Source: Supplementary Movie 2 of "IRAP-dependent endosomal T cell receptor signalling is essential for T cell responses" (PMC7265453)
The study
The authors ask where the TCR ζ chain (CD3ζ) sits inside T cells and whether the endosomal aminopeptidase IRAP affects its trafficking and signalling, using human Jurkat T cells and mice with or without IRAP.

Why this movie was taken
It is one of four live films of T cells contacting antigen-presenting cells. Raji B cells loaded with the superantigen SEE were seeded in a chamber and Jurkat T cells expressing a GFP-tagged CD3ζ reporter were added. Movies 3 and 4 show IRAP knockout Jurkat cells; this one is taken to show control (IRAP-expressing) cells, inferred from the text because its own legend is missing. Green: CD3ζ reporter. Blue: CellTrace Violet dye; the methods say it labels the Raji cells, but the legend of the companion movies says both cell types. Single panel, Zeiss LSM 510 microscope. The printed clock (h:min) runs from 00:00 to 00:22 over 23 frames, about 1 min apart. No scale bar.

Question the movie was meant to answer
Where is CD3ζ in the T cells during contact with a Raji cell, and does its distribution change over time?

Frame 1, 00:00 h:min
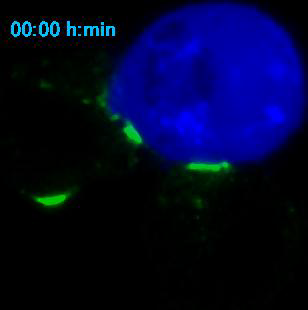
Two Jurkat T cells appear to have already built immunological synapses on a single Raji B cell, so the clock starts after contact, and their resting CD3ζ distribution is not shown. The Raji cell carries the dye and the presumed T cells look dark, which fits dye on the Raji cells only. SEE bridges MHC class II on the Raji cell to the TCR β chain and so engages many receptors at once. CD3ζ, the TCR's main signalling chain, carries ITAMs that Lck phosphorylates to recruit ZAP-70. In other T cell work, synaptic receptor comes from lateral movement in the membrane and from endosomes delivered toward the contact; IRAP marks one such endosomal pool.

The T cell below the Raji cell holds CD3ζ in a dense, flat plate against it, with faint puncta behind that are probably endosomes. The T cell beside it has one compact cluster at the interface and smaller clusters along the same contact, perhaps receptor not yet gathered together. A second, crescent-shaped CD3ζ accumulation lies away from the Raji cell; it could be a contact with an unlabelled neighbour or a separate membrane cap. The movie can now test whether synaptic CD3ζ is held, replenished or internalised.

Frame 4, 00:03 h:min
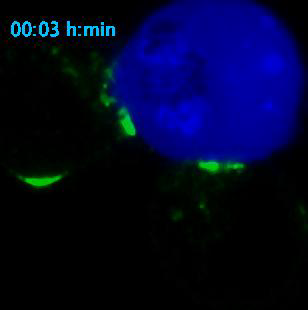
Both T cells keep most of their visible CD3ζ at the Raji contact, but it is being rearranged there. The T cell beside the Raji cell holds its main cluster throughout. Its smaller clusters brighten and join into an irregular patch by 00:02, still separate from the main one. They could be microclusters coalescing, in other T cells moved by actin flow and dynein, or receptor arriving from endosomes; no punctum is seen fusing here.

The lower T cell's plate stays continuous through 00:02, then shows a dense portion and a weaker, beaded one. This may be local regrouping or loss of receptor, but a tilt of the contact out of the focal plane could look the same. The puncta behind it change position from minute to minute, fitting mobile endosomes whose direction of traffic is unresolved.

The distant crescent persists and shifts as the cells move, so it is a stable accumulation, probably on the lower edge of the neighbouring T cell; its cause remains open.

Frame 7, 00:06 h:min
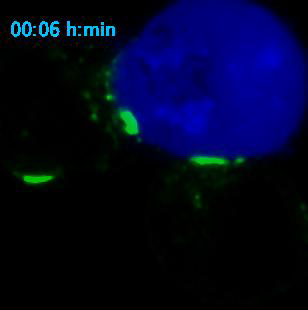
The lower T cell regathers CD3ζ into a dense synaptic plate, which argues against lasting receptor loss there. Its weak, beaded portion strengthens by 00:04 and joins the rest into a continuous band at 00:05; by 00:06 a long plate and one small separate cluster remain. Lateral clustering in the membrane, endosomal delivery or a changing contact tilt could each explain this. Puncta lie behind the plate throughout, but none is seen fusing with it.

In the T cell beside the Raji cell, the main cluster encloses a CD3ζ-poor gap at 00:04 and 00:05, then looks compact and filled at 00:06. The gap may be a membrane fold or a receptor-poor zone that closed or left focus. The neighbouring patch resolves into discrete spots, so its earlier coalescence was not lasting. More puncta stand out just behind this contact, probably endosomes gathered near the synapse, though they could carry receptor in or out. The distant crescent persists but shortens.

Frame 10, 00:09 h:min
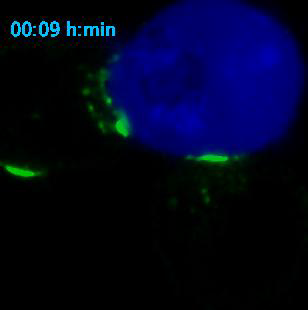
The T cell beside the Raji cell now keeps less of its visible CD3ζ in the main synaptic cluster. The cluster is still large at 00:07, but by 00:08 it has narrowed to a wedge, and by 00:09 one end is dense while the end nearer the smaller clusters is faint and overlaps the Raji dye. Puncta behind this contact dim at 00:07, then reappear and by 00:09 form a loose arc along it. Together this could mean that engaged receptor is being internalised into endosomes, as happens in other activated T cells. No punctum is seen budding off, however, and the overlap with dye suggests that the contact is also tilting out of focus. The smaller clusters meanwhile partly rejoin into a beaded band.

The lower T cell holds its plate. Its separate cluster appears to join the plate at 00:07, but by 00:09 a dense centre is flanked by weak edges. A pair of puncta stays behind it, so these probable endosomes are not all travelling quickly. The distant crescent moves farther from the Raji contact and tilts without dispersing.

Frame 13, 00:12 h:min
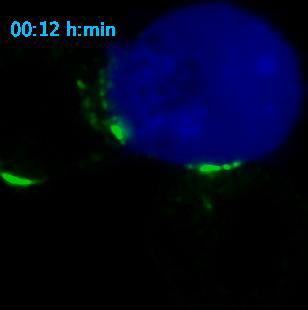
The T cell beside the Raji cell regains CD3ζ signal in its main synaptic cluster at 00:10 and 00:11, so the drop at 00:09 was not a lasting loss and the case for net internalisation weakens. At 00:10 the cluster broadens and sends a short extension into the T cell, and by 00:11 a faint CD3ζ streak runs from it toward the arc of puncta. The streak could be a tubular endosome, a membrane fold or blurred moving vesicles, perhaps linking synaptic and endosomal pools, but the direction of traffic cannot be read. At 00:12 the dense core is small again, about as small as at 00:09, yet it is wrapped in a wide faint skirt that overlaps the Raji dye, and the signal in and around it is no lower than at 00:09. The contact is therefore probably tilting in and out of the focal plane, which can mimic uptake and recovery. The puncta stay close behind the contact, which suggests an endosomal pool held near the synapse.

The lower T cell's plate spreads along the Raji surface at 00:10, then resolves into a dense centre with beads beside it, consistent with continued regrouping of receptor. Its paired puncta dim by 00:11, and one elongated spot remains visible at 00:12, so they may have moved, merged or left focus. The distant crescent persists but now reaches the edge of the field, so its whole length is no longer seen.

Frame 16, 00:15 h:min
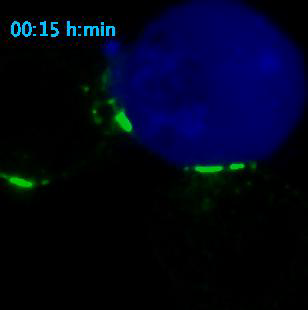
Both T cells pack their synaptic CD3ζ into fewer, denser clusters, while the amount seen at each contact stays about level, which fits regrouping and argues against net loss so far. In the lower T cell, the beads beside the dense centre are replaced by 00:13 with one elongated cluster, probably by coalescing. A gap still separates the two at 00:15, although the main plate has lengthened, and a dim spot now flanks each end. Faint puncta deep in this cell at 00:13 and 00:14 are lost by 00:15, so they probably mark endosomes passing through focus, while two small ones appear just behind the second cluster.

In the T cell beside the Raji cell, the main cluster becomes dense again and aligns with the Raji surface, while the beaded band thins to a few spots, one close to the cluster. By 00:15 the endosomal arc curls up to this nearby spot and almost closes a loop behind the contact. The spot may be exchanging receptor with these endosomes or feeding the cluster laterally, but no fusion is resolved.

The distant crescent keeps its visible size and gains a bead at one end. The faint CD3ζ line between it and the synapse is now clearest, supporting its place on this T cell's membrane. The Raji cell also shows a small, rounded, dye-filled body at the far end of this contact by 00:15; it could be a bleb or an adjacent fragment.

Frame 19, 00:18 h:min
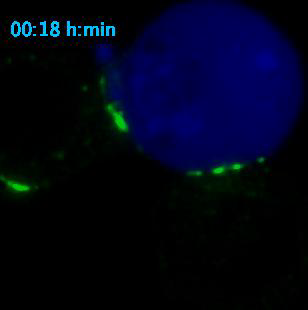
The lower T cell's main synaptic plate shrinks, so the dense packing at 00:15 did not last. The plate loses about half its length by 00:16, at the end nearer the other T cell, while its neighbouring cluster lengthens and by 00:17 has divided in two. By 00:18 four small, spaced clusters follow the curve of the Raji surface, and the outermost has moved away from the rest. Receptor is probably redistributing along the contact. The signal at this contact falls by roughly 40%, but the distant crescent, which lies on another T cell and away from the Raji cell, falls by about 30% in the same minutes. Most of the drop is thus probably shared bleaching or focus loss, with limited room for synapse-specific uptake. Release of receptor toward the Raji cell is another possibility: in other T cells, TCR-rich synaptic domains split after about 15 minutes and leave extracellular vesicles (PMC9963302). No bright endosomes appear behind the contact.

In the T cell beside the Raji cell, the nearby spot becomes linked to the main cluster by a thin CD3ζ bridge at 00:16 and remains joined, supporting lateral feeding, although a tilted contact could look similar. The puncta behind this synapse thin out to about one by 00:18. They may have delivered receptor, but the main cluster does not enlarge. Farther along, the Raji cell pushes a dyed lobe against this T cell from about 00:16, and the T cell's remaining CD3ζ band lies along the lobe's outer side.

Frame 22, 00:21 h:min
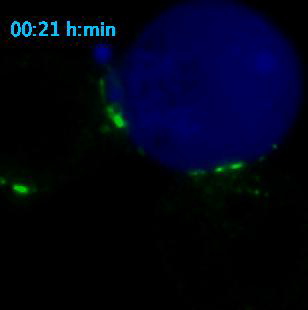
The lower T cell shows more CD3ζ puncta behind its thinning synapse, but this is weak evidence for internalisation. Very faint spots at about the same depth at 00:19 and 00:20 become a small, brighter scatter by 00:21, probably endosomes, and this cell has held puncta behind its contact for most of the film. The contact signal falls by about a quarter over these three minutes, and so does the distant crescent, so the weakening is not specific to the synapse. Arriving endosomes or vesicles entering focus remain equally possible. Along the contact, the two middle clusters elongate and nearly meet, and the cluster nearest the other T cell fades. The outermost spot moves farther out along the Raji surface each minute, while the middle clusters barely shift. Not all receptor is therefore gathering toward one centre; this spot could ride a moving cell edge, or be receptor left on the Raji cell.

In the T cell beside the Raji cell, the main cluster shortens and stays joined to its neighbouring spot, while the beaded band is a thin line along the outside of the Raji lobe. The puncta behind that band fade. Another punctum lies some way from the main cluster at 00:20 and close to it at 00:21; if it is the same one, it moved toward the contact, as a delivering endosome would. The distant crescent shrinks to a compact spot with a separate bead at the edge of the field, so part of it may lie outside the view.

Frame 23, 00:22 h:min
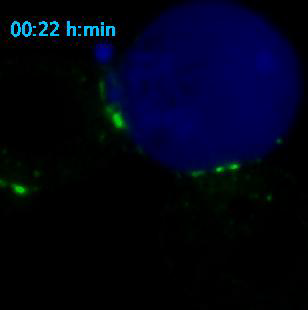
Both T cells end the movie with CD3ζ still concentrated at the Raji contact, so the synapses hold receptor for 22 minutes while rearranging it. In the lower T cell, the middle clusters separate again and the cluster nearest the other T cell brightens slightly, so it has not been lost. The outermost spot moves still farther along the Raji surface, now well clear of the other clusters. It may be carried at a moving contact edge or be receptor left on the Raji cell.

Behind this synapse, most of the scattered puncta dim, while one bright punctum lies farther to the side and slightly deeper. A faint punctum had already been at that place at 00:19 and 00:20, so it may be the same endosome coming into focus and not receptor newly moving inward. Beside the other T cell's main cluster, the punctum that was close at 00:21 is dimmer and farther off, about where it was at 00:20. If it is one endosome, it approached and withdrew, which gives no net direction. Small puncta now lie near the distant spot, perhaps endosomes there.

The movie therefore shows synaptic CD3ζ with mobile, probably endosomal puncta nearby, but resolves neither delivery nor uptake; IRAP's role needs the knockout comparison.

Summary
The superantigen SEE bridges MHC class II on the Raji cell to TCRs on the Jurkat cells, so each presumed T cell concentrates CD3ζ, the receptor's signalling chain, at its contact. In other T cells, lateral movement and endosomal delivery supply this site, while internalisation and release in vesicles remove receptor (PMC9963302). Here, two T cells already hold synaptic CD3ζ at 00:00.

The lower T cell starts with a dense plate, which beads at 00:03, regathers by 00:06 and shows a dense centre with beads at 00:12. Dim spots flank the plate and its neighbouring cluster by 00:15; the plate then shortens and the neighbour divides, leaving four spaced clusters by 00:18. The T cell beside the Raji cell keeps one main cluster, whose dense core shrinks at 00:09, recovers at 00:10–00:11, shrinks again at 00:12 and is dense by 00:13. These swings come with a blurred skirt, so they are probably partly focus. The cluster joins a neighbouring spot from 00:16. Puncta, probably endosomes, form an arc behind this contact from about 00:08, almost close a loop at 00:15, then thin out. A distant crescent shrinks to a spot by 00:20–00:21. After 00:15 the crescent and both synapses lose similar fractions of their bright signal, roughly 55–65%, so most of the late fall is probably shared bleaching or focus loss, not receptor leaving the synapse alone.

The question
CD3ζ lies mainly at the Raji contact throughout, with smaller amounts in intracellular puncta, probably endosomes, and in a separate accumulation away from the Raji cell. Only a faint rim marks the rest of each T cell's edge. Its distribution changes: one synapse goes from a plate (00:00, 00:06) to spaced clusters (00:18, 00:22), while the other keeps a main cluster as its puncta gather (00:12) and thin (00:18).

The movie answers the question partly. It shows location and rearrangement clearly, but contact precedes the first frame, so initial recruitment is missing. The brightest clusters reach the display limit, so gaps and gains inside them can be hidden. With one-minute sampling and a single plane, it cannot separate delivery, uptake, release and focus loss. In the two companion knockout movies, CD3ζ also outlines most of the T cell's edge, unlike here, but a few cells under separate imaging conditions cannot establish IRAP's role. The authors' later review reports that control synapses are continuously supplied from the intracellular pool, while knockout synapses are more static and draw on the plasma membrane (PMC7606930). The mobile puncta here fit that account without showing delivery.

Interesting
1. A rounded, dye-filled body appears beside the Raji cell at 00:14–00:15, and a dyed lobe presses on the same T cell contact from about 00:16. The body becomes over one and a half times as bright as the Raji interior by 00:22, and the T cell's CD3ζ band lies along the lobe. This could be a bleb, early Raji damage or membrane being pulled by the T cell; an adjacent dyed fragment is also possible. I am confident it is present, but not of its cause. A Raji membrane marker, a death dye and Raji cells without SEE would test this.

2. An outermost CD3ζ cluster moves steadily along the Raji surface, away from the others, by about one-fifth of the Raji cell's diameter between 00:17 and 00:22. In primary T cells, actin waves carry some TCR microclusters outward, but that movement was reported missing in Jurkat cells (PMC12936205). A moving contact edge, or receptor left on the Raji cell, is therefore at least as likely. Confidence in the movement is fairly high, because positions progress evenly, and low in the cause. Faster volume imaging with actin and Raji membrane markers would test this.

3. The distant CD3ζ crescent shrinks to a spot without an evident labelled partner. It could be a contact with an unlabelled cell or a membrane cap. Confidence is moderate in the change, because it reaches the field edge from 00:10–00:12 and bleaching contributes, and low in the cause. Transmitted light, a wider field and separate dyes for each cell type would distinguish them.

